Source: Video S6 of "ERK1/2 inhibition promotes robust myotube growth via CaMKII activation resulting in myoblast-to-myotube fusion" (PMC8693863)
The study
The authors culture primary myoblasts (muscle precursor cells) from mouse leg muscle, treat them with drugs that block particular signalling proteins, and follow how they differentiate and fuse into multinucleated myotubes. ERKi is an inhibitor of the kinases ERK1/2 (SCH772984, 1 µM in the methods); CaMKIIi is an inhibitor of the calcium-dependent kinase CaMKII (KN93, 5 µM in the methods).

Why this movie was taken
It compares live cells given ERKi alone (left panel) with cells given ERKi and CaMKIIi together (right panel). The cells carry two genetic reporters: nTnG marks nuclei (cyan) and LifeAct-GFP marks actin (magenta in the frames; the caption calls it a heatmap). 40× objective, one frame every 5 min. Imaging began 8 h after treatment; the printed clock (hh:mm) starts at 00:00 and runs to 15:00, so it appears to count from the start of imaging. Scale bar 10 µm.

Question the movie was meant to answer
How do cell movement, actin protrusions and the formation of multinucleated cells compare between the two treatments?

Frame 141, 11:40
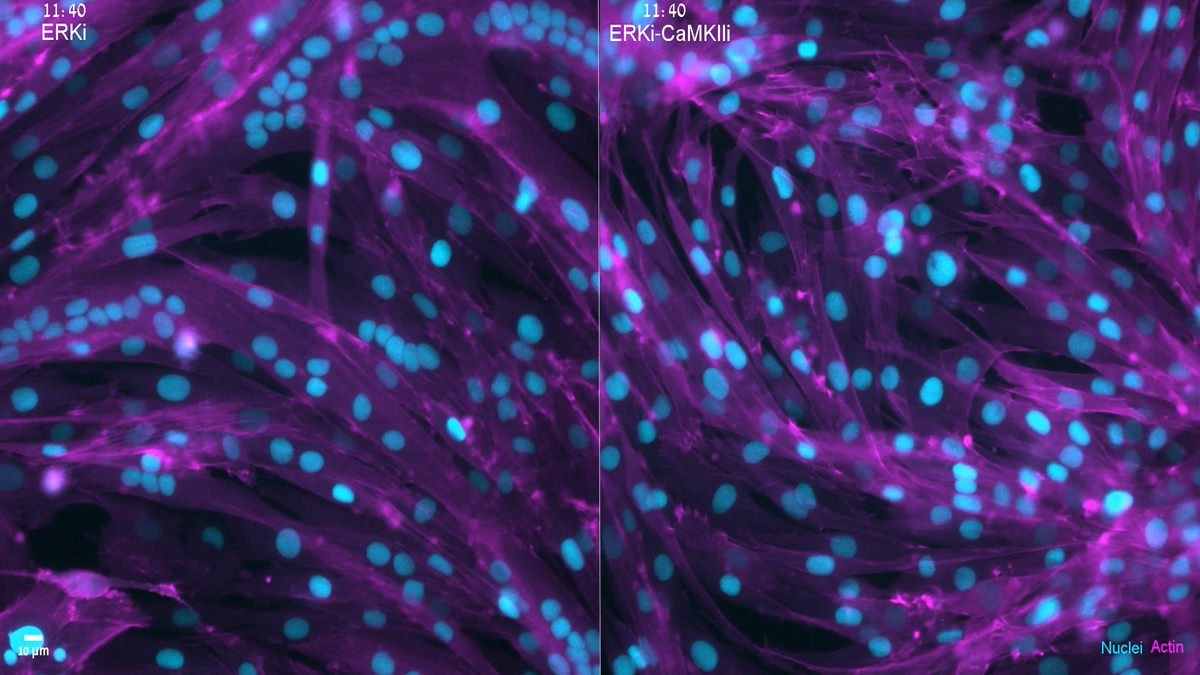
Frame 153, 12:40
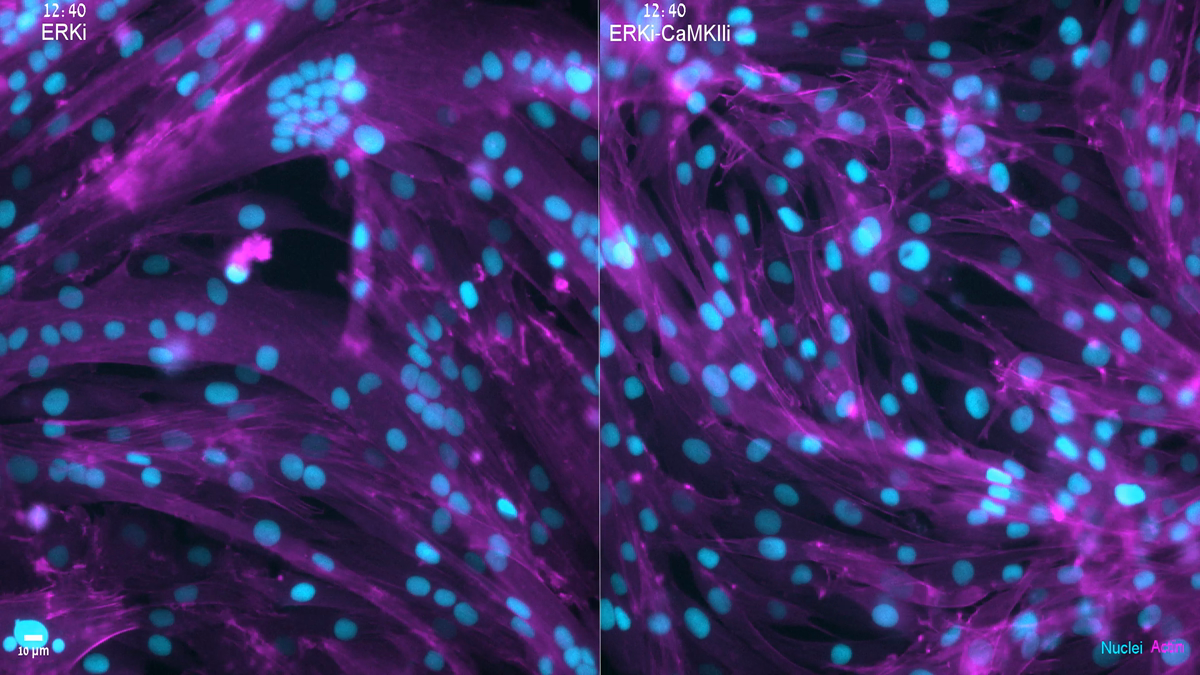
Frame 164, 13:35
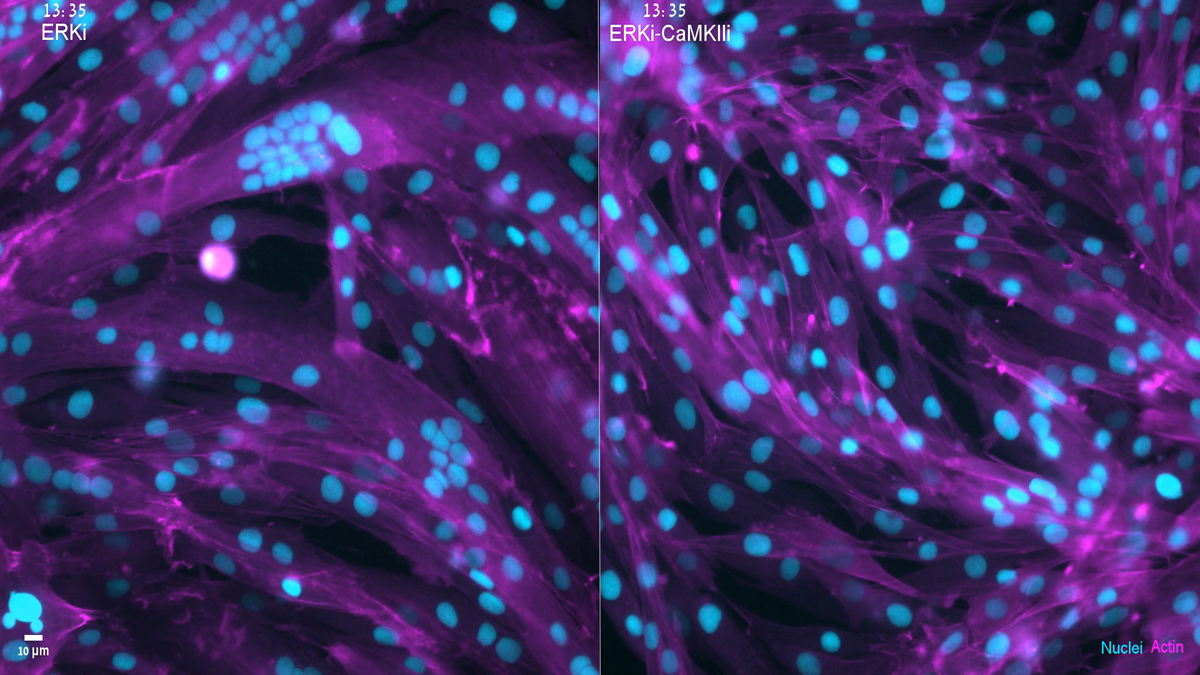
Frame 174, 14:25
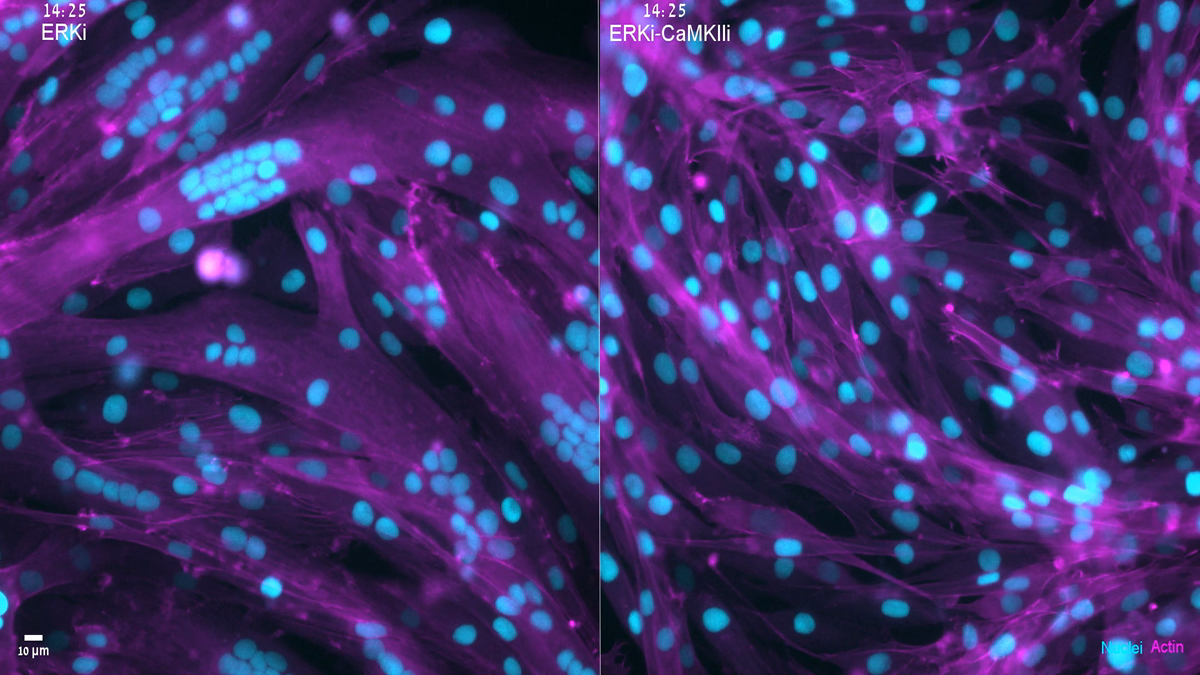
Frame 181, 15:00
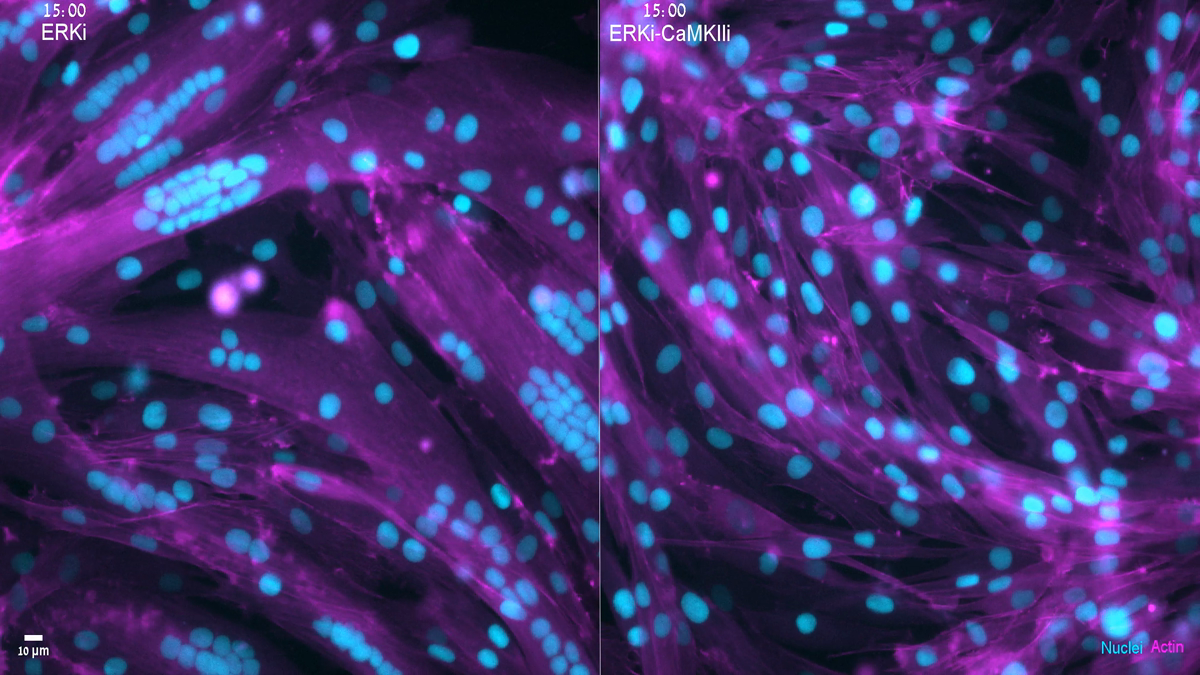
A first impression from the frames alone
A bridging cell holds a long-lived actin foot, apparently delivers a nucleus to one myotube, then lets go of its other anchor. Frames: the LifeAct-rich foot persists from about 12:05 and is gone by 13:55. The junction flares, the lower nucleus moves into the broad cell by 14:25, and the upper end releases near 14:40-14:50. Inference: if this is fusion, nuclear entry lags loss of the actin focus by about 20-30 min, and release of the far end follows content mixing. One cell linking two myotubes and joining only one would show that contact alone does not decide the partner. A two-nucleus strap would also make this syncytium-to-myotube fusion.

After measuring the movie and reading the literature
A two-nucleus muscle cell apparently joins one myotube
In one event, a thin muscle cell that appears to hold two nuclei keeps an actin-rich foot on a larger neighbour for at least 1 h 45 min; the foot vanishes within five minutes, one nucleus passes into that neighbour 20-30 min later and the far end lets go, which most likely means the cells fused, although mixing of their contents could not be tested.

The test that would settle this, passage of a second cytoplasmic colour, cannot be run on this movie, and the two substitutes I tried did not support mixing: LifeAct brightness did not discriminate and nuclear-reporter content showed no step. Fusion is therefore inferred, at about 80%, from one event.

What is seen is solid. In the ERK-inhibitor panel a narrow strap, apparently with two nuclei, spans a gap between two broad cells. An actin-rich foot marks its lower contact from at least 12:05 to 13:50, roughly twice as bright as the cell below, and is gone at 13:55. Saturation, repeated frames and rescaling are excluded. The neck then widens from about 11 to 22 µm. The lower nucleus, parked for over an hour, starts moving within 5-10 min, is inside the broad cell at 14:20, and travels on away from the strap. The far end comes free around 14:30-14:40, a little earlier than first stated. By the last frame the strap has rounded up at the broad cell's edge with its second nucleus, so it looks absorbed whole.

Video S4 supports the reading: a protrusion rests on a myotube, cytoplasm mixes and the neck widens. An independent mouse study reports actin dissolving immediately after membrane fusion. The main rival, a strap crawling over its neighbour, is made less likely by the nucleus leaving the strap's outline.

A check for repeats narrowed the claim. A second strap in the same field, with one nucleus, also appears to enter a lower cell, but its tip actin was conspicuous for only about half an hour and its upper end was lost before its nucleus went in. So the long foot, two nuclei and release after entry hold for 1 of 2 straps. Persistent actin foci are common and even more numerous with the CaMKII inhibitor, and two automated searches gave no trustworthy comparison.

Not supported: that contact alone does not choose the partner (one cell; the upper contact may be overlap), and that fusion causes the release. A syncytial donor is likely, but two overlapping cells remain possible.

The source paper reports the class, fusion at a single protrusion in 85% of 46 events, and uses this movie for motility. Figures 2 and 4 and Supplemental Figures 2 and 5 do not show this event. What is left as new is one well-resolved case: a probable two-nucleus donor, a foot of at least 105 min against about 10 min of visible contact in Video S4, and a 20-30 min nuclear lag.

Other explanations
1. Strap crawls over the broad cell without fusing (about 12%). For: widefield single plane; other nuclei pass behind the strap (f164-169); both mixing surrogates uninformative. Against: nucleus leaves the strap body with no strap outline around it.
2. Ordinary adhesion or retraction focus (overlaps with 1). For: persistent foci common in both panels, abrupt endings common too (29 ERKi, 20 CaMKIIi, 30 S3). Against: neck widened and the other end let go.
3. Already continuous before f168 (about 5-8%). Cannot be excluded without a content marker; neck width and nuclear position were static until then.
4. Strap is two overlapping single-nucleus cells (25-30%). For: X-shaped crossing at f154; second nucleus starts in a different focal plane. Against: one outline from f136, nuclei carried together.
5. Far-end release coincident with, not caused by, fusion. Not excluded; in strap 2 the upper end is lost before nuclear entry.
6. Choice between two partners: not supported; upper contact may be overlap, 1 cell.
7. Focus or display artefact: rejected.

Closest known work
Nearest, opened: PMC8693863 (source; Figure 2D, Video S4). Same: ERKi mouse myoblasts, protrusion contact on a myotube, mixing, neck widening. Differs: mononucleate donor, membrane not actin marker; fusing contact seen for only about 10 min (00:40-00:48) before mixing at 00:50.

PMC12854672 (opened, keyword passages): LifeAct and Arp2 protrusions between mouse satellite-cell myoblasts, 'dissolved immediately after cell membrane fusion', n=8. Same: actin loss marks fusion. Differs: 2-min interval, finger-like protrusions; no binucleate donor or nuclear-entry timing in passages read.

PMC10912675 (opened, keyword passages): ERKi LifeAct/nTnG cells, 68 nuclei backtracked to fusion; no focus timing in passages read.

Abstracts only: PMC4546610 and PMC4256407 (Drosophila actin foci), PMC11650-type titin syncytium work PMC11651650, PMC11674136 (immature myotubes).

Left as new: one probable binucleate, double-anchored donor; a foot lasting at least 105 min; a 20-30 min nuclear lag in that one event.

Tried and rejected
1. LifeAct shaft/broad ratio as mixing test: not discriminating.
2. Nuclear-reporter exchange between the strap's nuclei: lower nucleus +2.2-fold over f134-150, largest of 74; upper -10%. Lower nucleus was blurred until about f136, so part is focus; other nuclei rose 1.7-2.0-fold in f146-166. No step at proposed fusion.
3. Apparent drop in lower-nucleus signal after entry vanished with local background.
4. Abrupt-ending focus detector: missed the known foot; counts 3 ERKi, 6 CaMKIIi, 6 S3 void. Retuned: 29 ERKi, 20 CaMKIIi, 30 S3; the known foot is not in its ten printed ERKi hits and the rest were not listed, so the positive control is unproven. The six best shown per main-movie panel were mostly debris, ruffles or moving cells, not strap feet. Neither count is evidence for or against a CaMKII effect.
5. Persistence search: followed the foot for f146-164 only; not fusion-specific.
6. Strap 2 nucleus tracking jumped to an overlapping nucleus at f132, so its path is by eye.
7. Literature searches: no matching event in titles or abstracts.

